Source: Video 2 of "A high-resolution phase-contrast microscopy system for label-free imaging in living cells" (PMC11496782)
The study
The authors adjust a commercial apodized phase-contrast (APC) microscope, a form of phase contrast designed to reduce halos around objects, using narrow-band 546 nm light, background subtraction and a sensitive sCMOS camera. They film living cultured cells and compare the unstained view with fluorescent organelle markers.

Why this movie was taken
It is one of a set pairing APC with one marker at a time. It shows an area of a living Vero cell (African green monkey kidney line) incubated for 30 min with 75 nM LysoTracker Green, a dye used here to label lysosomes; the medium was then replaced. Left panel: APC (greyscale). Middle: LysoTracker Green fluorescence (green on black). Right: merge. The two channels were taken about 0.4–0.5 s apart with a 100× objective at 37°C. One frame every 3 s, from 00:00 to 02:12 (clock at upper left, minutes:seconds). Scale bar 20 µm.

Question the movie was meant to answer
What do the dye-labelled structures look like in the unstained APC image, and how do they behave over time?

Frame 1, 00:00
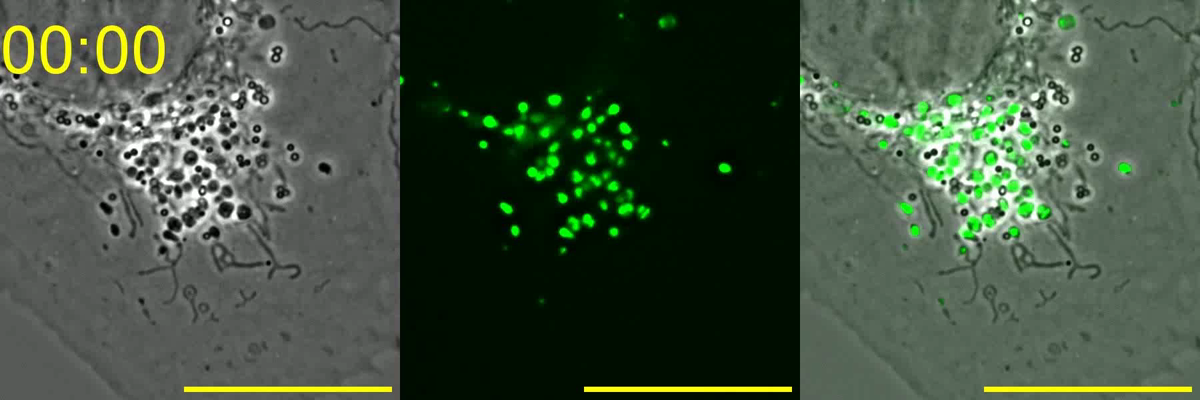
This Vero cell keeps most of its lysosomes in a crowd beside the nucleus, the large, granule-poor rounded body that the cluster borders. Lysosomes digest endocytosed and autophagic cargo, and their V-ATPase pumps protons inward to keep the lumen acidic. LysoTracker, a weak base, crosses membranes uncharged and is trapped once protonated, so its signal reports acidic compartments, including late endosomes, rather than lysosome identity or enzyme activity. In other cells, dynein gathers lysosomes toward the microtubule-organizing centre and kinesins carry them outward [PMC9452499]; this cluster probably reflects that balance, though no microtubules are labelled.

At this moment dozens of acidic organelles, mostly about 1 µm across, are packed next to the nucleus, with a few stragglers such as the one lying well away from the cluster. Many coincide with dark, compact granules in APC, as expected of lumens dense with protein and membrane. Small bright-centred, dark-rimmed bodies around the cluster mostly lack dye and are probably lipid droplets: in a companion film of Vero cells, such bodies carry a lipid-droplet dye. Slender, sometimes branched threads reaching into the thin cytoplasm look like the mitochondria marked in another companion film. The dimmer, blurred dye spots may lie out of focus, so they need not be less acidic.

The coming frames will test whether granules and dye move together, and whether lysosomes travel, touch or fuse.

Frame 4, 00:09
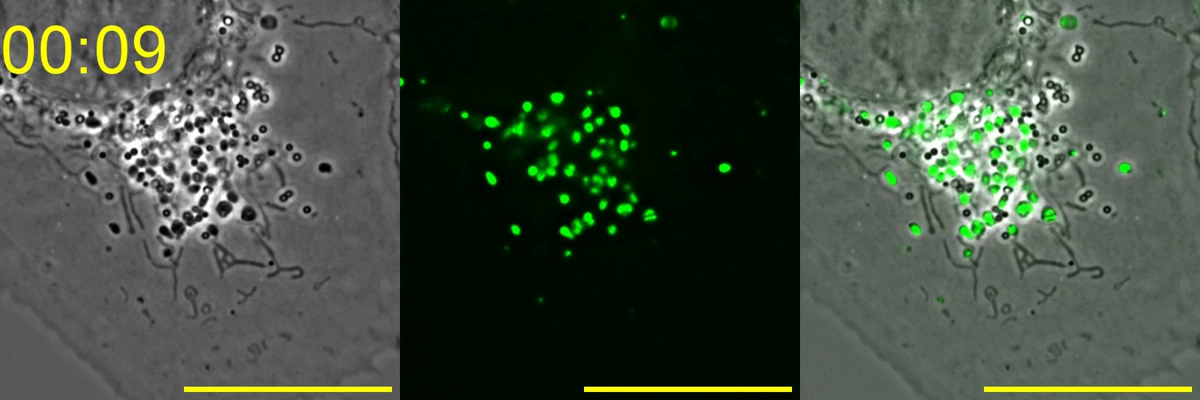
Single lysosomes are being hauled through a crowd that otherwise mostly jostles in place. One elongated lysosome at the cluster's outer flank travels about 3 µm toward the nuclear side, covering less ground in the first 3 s than in each later step (roughly 0.25, then 0.4 µm/s), and turns its long axis along its path. Such directed motion at this speed suggests a motor on a microtubule, plausibly dynein, though track polarity is unknown. Its lysosome neighbour barely moves, so the cell as a whole is not drifting.

A small acidic vesicle on the opposite flank jumps about 1.5 µm within 3 s, then nearly halts, as if its motor detached or it became tethered.

The travelling lysosome's dark APC granule and its dye move together, which strengthens their match. An undyed, bright-centred body beside it stays behind, and another parts from its companions, so these bodies move independently. A mitochondria-like thread also swings its side arm. No clear fusion is visible.

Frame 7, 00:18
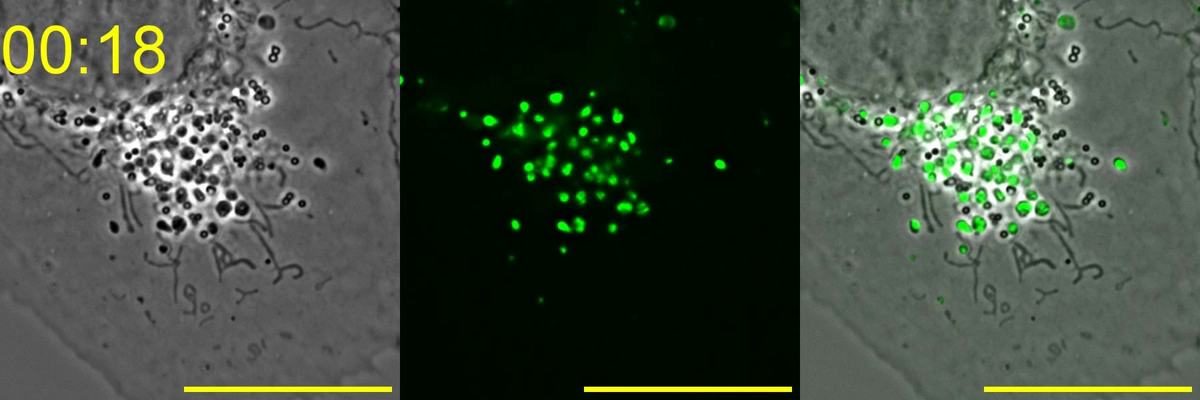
Transport is still pulling some lysosomes inward, and one departure shows that close contact need not mean fusion. A lysosome at the cluster's distal edge leaves a neighbour it had been almost touching. It travels about 2 µm toward the nucleus in 6 s, then nearly stops, as if its motor let go or it met an obstacle in the crowd; the neighbour stays put.

The elongated flank lysosome keeps heading nuclear-ward, but more slowly (about 0.2 µm/s), and swings its long axis again, perhaps as it follows a curved track. The small outlying acidic vesicle only steps inward and partly back, a wobble rather than a run.

A large lysosome crossed by a dye-poor band rotates while closing on its large neighbour. Its dark APC granule moves with it, and both stay distinct. The band probably marks undigested contents that exclude dye. Such contact could allow docking or brief content exchange, but neither is shown here.

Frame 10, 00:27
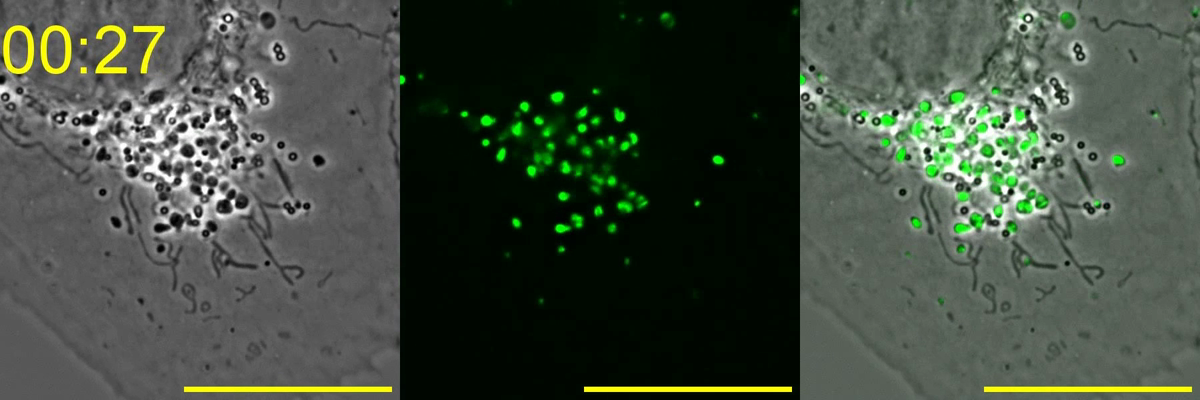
Outward transport now dominates the visible movement, showing that the cell sends acidic organelles in both directions. A small acidic vesicle, probably the one that had wobbled at the flank, runs about 5 µm away from the cluster. It slows from roughly 0.6–0.7 to 0.3 µm/s as it reaches a group of undyed, droplet-like bodies, its small dark APC granule keeping pace with the dye. A fainter acidic vesicle goes faster, running about 6 µm outward beside a long mitochondria-like thread and past its end, at roughly 1.2 then 0.8 µm/s. By 00:27 another small vesicle sits on a branched thread beyond the distal edge; it probably came from beside the lysosome there. Such sustained runs suggest motors, plausibly kinesins; slowing could reflect crowding, tethering or motor release.

Beside the first vesicle's route, a curved mitochondria-like thread gives way to a straight, extended one. The two organelles may share a microtubule, or the vesicle may have tugged the thread.

The elongated flank lysosome has slowed to about 0.1 µm/s, and the lone straggler hardly moves. Both large neighbouring lysosomes at the distal edge remain separate, so prolonged closeness has not produced visible fusion. The dye has dimmed overall by about a quarter since the start, more likely bleaching or dye loss than lumens turning less acidic.

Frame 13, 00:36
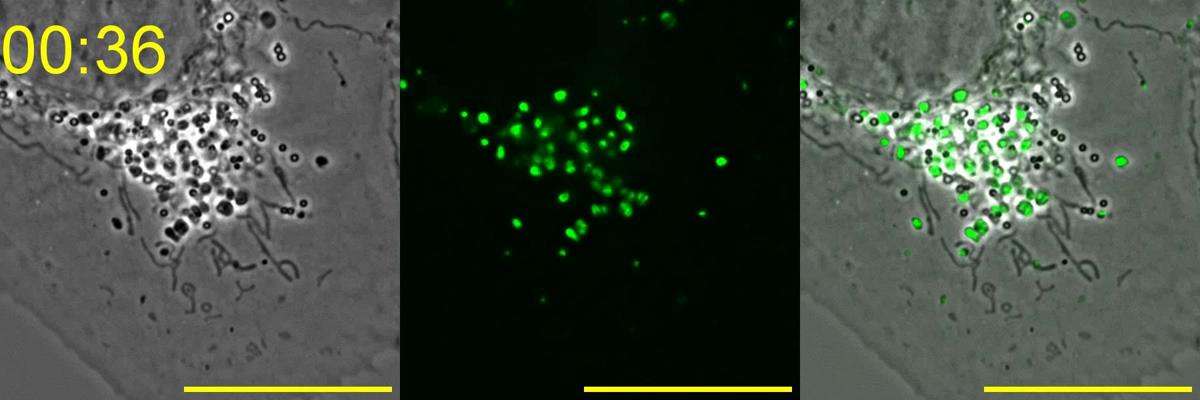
Lysosomes at the cluster's distal edge are being drawn into tighter contact, with their boundaries still intact. A teardrop-shaped lysosome works its way about 1.5 µm around a larger one in 6 s. It then turns and presses along it as the larger one shifts about 0.6 µm toward it. Both remain distinct dark granules with their own dye spots, so this looks like contact, perhaps tethering, rather than fusion.

Nearby, another lysosome travels nearly 2 µm nuclear-ward at about 0.2 µm/s and stops beside an acidic neighbour. The undyed droplet-like body next to it is left behind, so only the lysosome is being pulled, probably by a motor.

The outbound vesicle advances about 1 µm more, then stalls among the droplet-like bodies, and the elongated flank lysosome has stopped. In the thin cytoplasm, a faint acidic vesicle creeps, then jumps about 2 µm in 3 s to the end of a short mitochondria-like thread. They may share a track, but a functional contact cannot be resolved.

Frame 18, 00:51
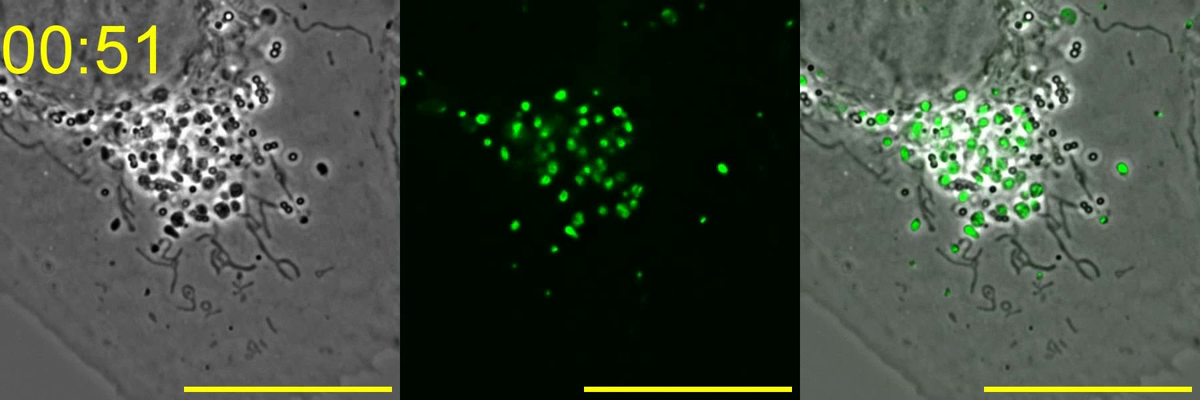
The distal lysosome pair slackens but does not clearly let go, while small acidic vesicles come and go around it. Within 3 s, the larger lysosome moves about 0.7 µm toward the nucleus and the teardrop-shaped one stays put. By 00:51 the space between the two dark granules is only about 0.3 µm, close to the optical limit, and their dye spots still abut. The two could have slackened a tether or simply be crowded. Each remains an intact granule with its own dye, which argues against completed fusion, though a brief exchange of contents could go unseen.

The acidic vesicle at the end of the short mitochondria-like thread leaves, covering about 3 µm, up to 1.5 µm of it in a single 3 s step. Its small dark APC dot travels with the dye. The short thread stays behind, but a finer thread-like structure lies against the vesicle as it retreats, so the two may share a track.

Just beyond the distal edge, a small acidic vesicle slips about 1 µm away, then stalls. The vesicle on the branched thread sets off about 1 µm outward in the last 3 s. A third dyed granule appears beside the large distal pair at the same time, perhaps emerging from overlap. The flank lysosome and the outbound vesicle make no new runs.

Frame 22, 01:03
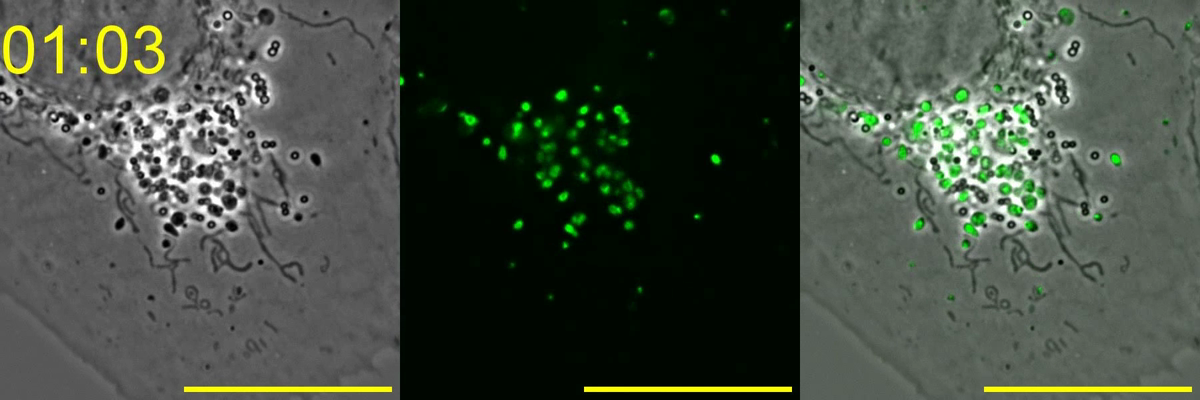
The crowded cluster lets lysosomes slip past other organelles and change partners, while motors keep working at its rim. One lysosome at the distal edge breaks from two undyed, droplet-like bodies and runs about 3 µm along the margin, slightly outward. It covers just over 2 µm of that in one 3 s step (roughly 0.75 µm/s), then creeps. The two bodies part, one shifting about 1 µm the same way, perhaps pushed aside. An elongated dyed granule, probably one from just inside the cluster, follows it outward by 3–4 µm and settles into the vacated space beside the large distal lysosomes, without visible fusion.

At the opposite flank, a lysosome moves about 1 µm away from the cluster and squeezes past another undyed body, which gives way sideways.

The small vesicle beyond the teardrop-shaped lysosome steps nearly 1 µm, returns, then steps again while the teardrop stays put. This could be opposing motors or movement on a loose tether. The lone straggler now creeps about 1 µm inward, so it is not permanently anchored.

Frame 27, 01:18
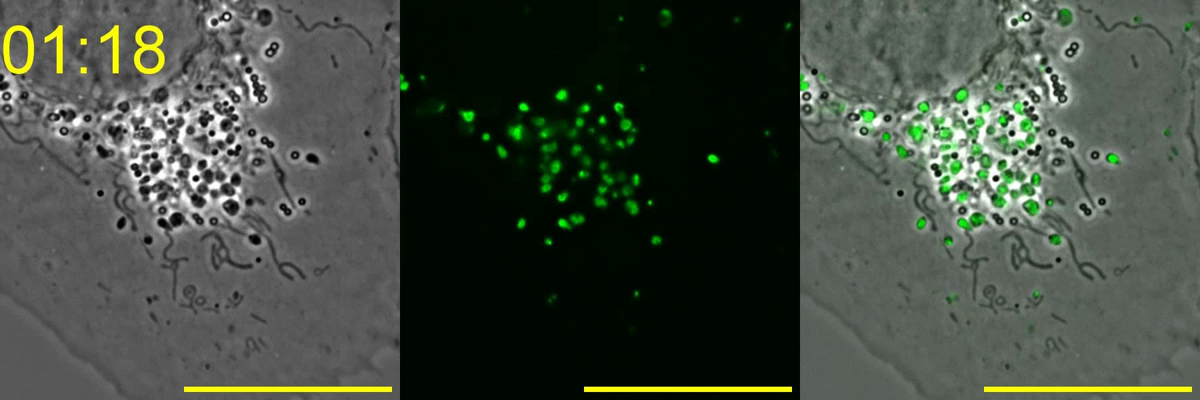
Opposing transport now shows up in what is probably a single organelle. The outbound vesicle that had stalled among the undyed, droplet-like bodies turns back and covers about 4–5 µm toward the cluster's edge, moving at roughly 0.5–0.6 µm/s with a pause partway. The bodies stay behind, so its stall was not permanent anchoring. Reversal could mean that dynein took over from kinesin, although neither motor is labelled.

Meanwhile, the lysosome that had just run along the distal margin leaves the cluster, reaching about 4 µm outward by 01:15. It moves nearly 2 µm in the first 3 s, slows near mitochondria-like threads, then backs up about 1 µm in the last 3 s. Its dark granule and dye stay matched, but contact with the threads is unresolved.

The teardrop-shaped lysosome swings about 1 µm around its large neighbour in 3 s. The gap between them opens to about 0.5 µm at 01:09 and narrows again by 01:15, with both granules distinct. Pivoting while staying this close suggests a loose tether or confinement by the crowd. The small vesicle beyond them shifts about 1.7 µm sideways with an out-and-back detour, again suggesting competing motors or a loose tether.

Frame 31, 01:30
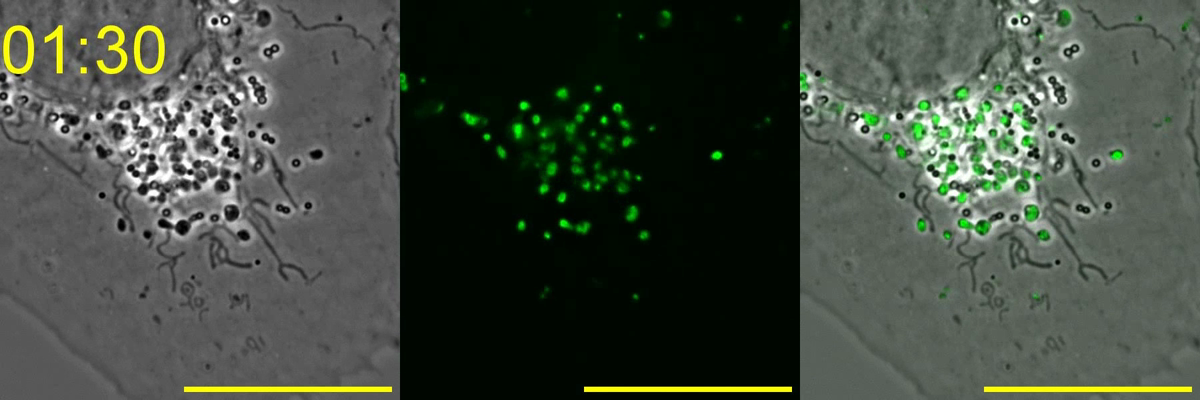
The cluster's distal side is loosening: some lysosomes shift toward the nucleus while others hold back, so the crowd behaves as separate cargoes rather than one bound mass. A large dark lysosome at the margin draws about 1.3 µm inward as the big distal one edges up to 1 µm outward. A clearer cytoplasmic gap opens, with droplet-like bodies strung along it. The teardrop-shaped lysosome keeps its tail against its large neighbour as that neighbour shifts about 1 µm; both are still separate granules, so nearly a minute of close apposition has brought no visible merger.

A small acidic vesicle at the flank, probably the one that had just turned back, waits about 6 s, then goes nearly 2.5 µm deeper along the cluster's side, reaching about 0.5 µm/s. The lysosome that had left the distal edge retreats about 2 µm in 6 s, then slips under 1 µm outward and stalls, again consistent with competing motors or a tether. The straggler lunges inward by 01:24 and is back by 01:27, about 1 µm each way, so it is held only loosely. Beside the nucleus, another small dyed vesicle parts from the droplet chain and moves 2–3 µm away from the cluster.

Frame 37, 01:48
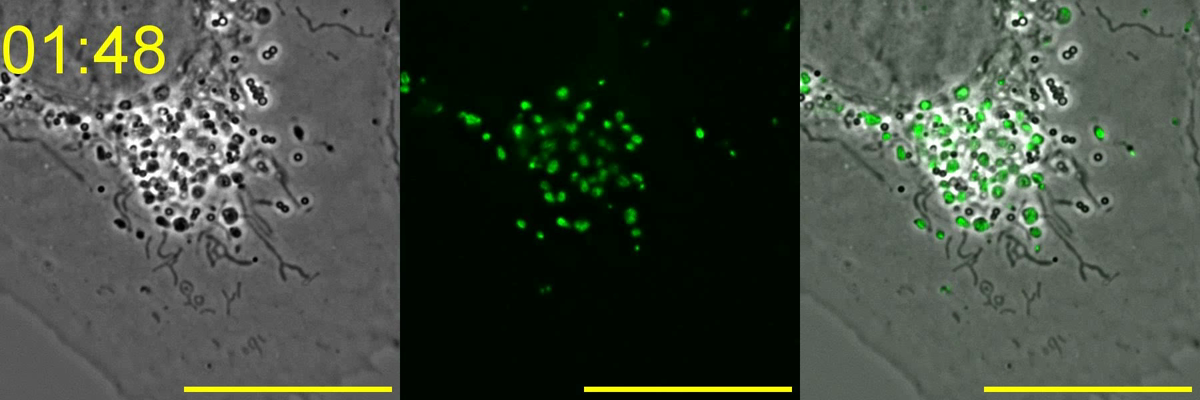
The lone straggler breaks into a directed run after more than a minute and a half of wobbling and short, partly undone steps, so it was loosely held, not stranded. From 01:30 to 01:42 it barely moves. Then it swings its long axis and travels about 1.6 µm nuclear-ward in 3 s (0.5 µm/s), slowing afterward, while the droplet-like body beside it stays put.

Just before this, a small acidic vesicle passes close by. It leaves the cluster's flank at roughly 1.1 µm/s, stalls near 01:36, turns and skirts the straggler, then stalls farther out. Its pass might have knocked the straggler loose or shared its track, but could be coincidence. During the fastest steps its APC granule leads its dye, as expected for channels taken 0.4–0.5 s apart.

Another small vesicle comes in from the thin cytoplasm, covering about 4.5 µm, nearly half in one step, probably by dynein. The teardrop-shaped lysosome and its large neighbour remain separate.

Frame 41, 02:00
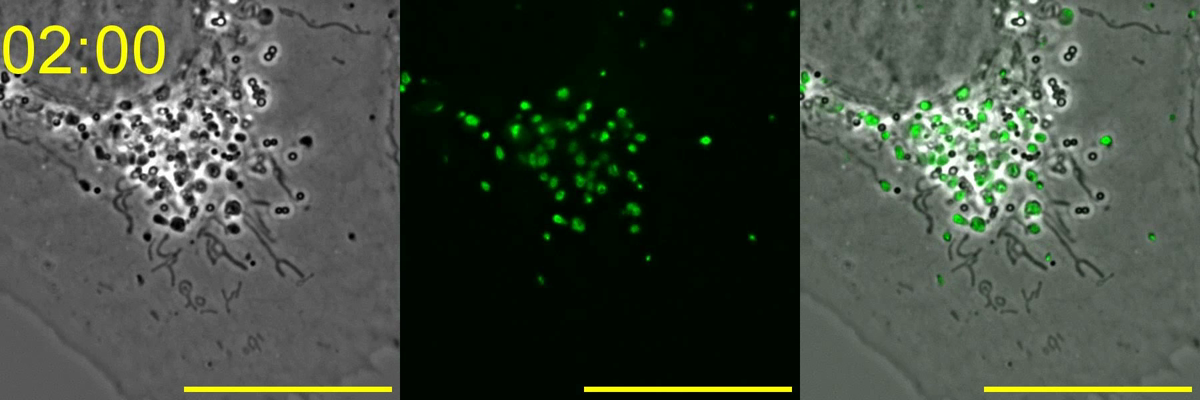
Lysosomal traffic now runs along the cluster's flanks and out into the thin cytoplasm, with rapid runs broken by pauses. One elongated lysosome that had sat beside a mitochondria-like thread advances about 1.2 µm and stalls until 01:54. It then covers about 2 µm in 3 s (0.6–0.7 µm/s) and about as much again by 02:00. It squeezes past an undyed, droplet-like body that barely moves and ends at the tip of another thread. This course skirts the cluster on the way toward the nucleus, suggesting a motor on a microtubule outside the crowd, though contact with the thread is unresolved.

The small acidic vesicle that had passed the straggler waits about 3 s, then runs roughly 8 µm into thin cytoplasm, nearly 5 µm of it in one step (1.6 µm/s), and almost stops. The uncrowded surroundings probably allow this speed. The straggler itself eases back about 1 µm, so its inward run was brief. Near the distal edge, the vesicle that had come in from the thin cytoplasm turns and eases about 1.5 µm outward again. The teardrop-shaped lysosome and its large neighbour stay close but distinct.

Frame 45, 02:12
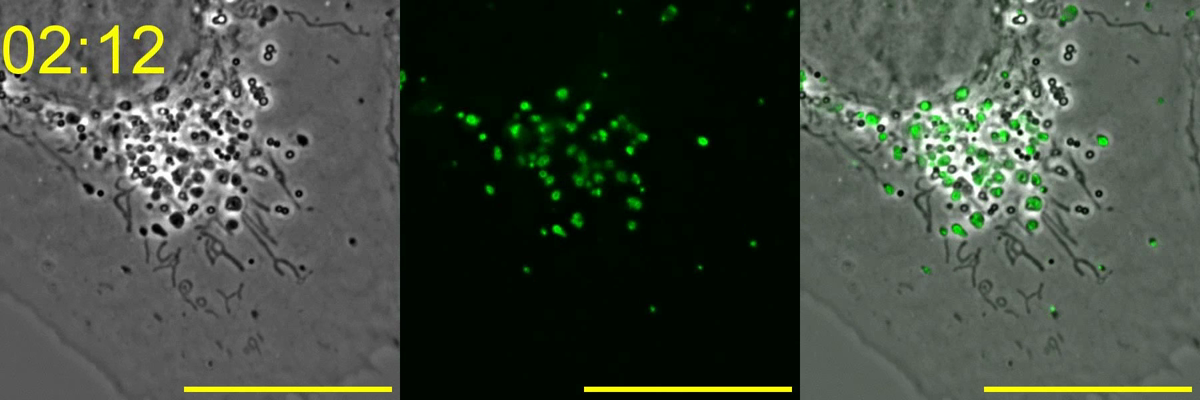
Outward transport continues to the end of the film, in bursts. Beyond the distal edge, a small acidic vesicle, probably the one that had come in from the thin cytoplasm, jumps about 4 µm back out in the first 3 s (roughly 1.3–1.4 µm/s), pauses, creeps about 1 µm farther and stops. A second small vesicle leaves the distal edge beside the big lysosome there. It covers 3–4 µm between 02:03 and 02:06 (about 1.2 µm/s) and over 2 µm more to a mitochondria-like thread's tip, then nearly halts. These runs suggest motors, probably kinesins, though track polarity remains unknown.

At the cluster's distal edge, the teardrop-shaped lysosome pivots away from its large neighbour, opening a gap of about 1 µm by 02:06 that lasts to the end: their first clear parting after almost a minute and a half of closeness. The small vesicle beyond it moves about 1 µm to nestle against it, yet all three remain distinct. The straggler stays parked.

Across the film, many dark APC granules travelled with their dye, supporting their identity as acidic organelles, even as overall dye signal roughly halved. They combined jostling, reversible contacts and brief two-way runs, without visible fusion.

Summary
This Vero cell gathers most of its acidic organelles beside the nucleus and keeps exchanging members with the periphery. Lysosomes and late endosomes keep their lumens acidic by pumping protons, and that acidity traps LysoTracker. The cluster persists from 00:00 to 02:12, while individual organelles jostle or make brief runs.

An elongated lysosome moves inward by 00:09. A small vesicle probably runs outward by 00:27, stalls among undyed bodies, then turns back around 01:18. Another comes in from the thin cytoplasm by 01:48 and probably shoots back out by 02:03. The lone straggler only wobbles and takes short steps until 01:42, then moves inward. By 02:00 a small vesicle reaches about 1.6 µm/s in the thin cytoplasm, and outward bursts continue to the end. These runs fit microtubule motors, known in other cells to be dynein and kinesin [PMC9452499], though neither is labelled here.

At the distal edge, a teardrop-shaped lysosome presses against its larger neighbour at 00:36, pivots around it while staying within about half a micrometre, and clearly parts only at 02:06, by about 1 µm. The two never visibly fuse.

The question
The movie answers this partly: clearly for well-separated organelles, less so inside the cluster. In APC, dye-labelled organelles are compact dark granules, round to elongated, mostly about 1 µm across, with smaller mobile dots. The straggler (00:00–02:12), the distal lysosomes (01:30) and the peripheral vesicles (02:12) show the match best; shared travel at 00:09, 00:27 and 00:51 strengthens it. The organelles jostle, pause, run both ways and touch reversibly.

Darkness alone is not diagnostic: a dark dot beside the mitochondria-like threads lacks visible dye at 00:00, 01:03 and 02:12. Crowding, focus and the channel delay limit one-to-one matching, and the dye reports acidity, not lysosome identity. Its overall signal also roughly halves, fastest in the first half minute, probably through bleaching or dye loss, so brightness over time does not report changing pH.

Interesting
1. Lysosomes stay close without visible merger; one pair does so for almost a minute and a half (00:36–02:03), then separates. They may be tethered but not fusing, or simply crowded. In HeLa cells, tethers last about a minute and mostly end in untethering rather than fusion [PMC9437119]. I am fairly sure this pair stays separate, but not that it exchanges nothing. Loading separate lysosomes with differently coloured dextrans, then imaging faster in three dimensions, would test for content transfer.

2. Small acidic vesicles pause at or on mitochondria-like threads (00:27–00:48, 00:36, 02:09–02:12), as does an elongated lysosome at 02:00. This could reflect contact sites, shared microtubules or chance; my confidence is low. Labelling mitochondria, lysosomes and microtubules, comparing pauses with randomised positions, and perturbing Rab7-dependent tethering would separate these.

3. Some lysosomes hold dye unevenly, including one crossed by a dye-poor band (00:18). Undigested material could exclude dye, or two closely pressed organelles could mimic a band; near-saturated dye at the start may hide further cases. I am moderately sure of the unevenness, less of its cause. LAMP1 labelling, a ratiometric pH probe and correlative electron microscopy would distinguish contents, acidity and paired membranes.

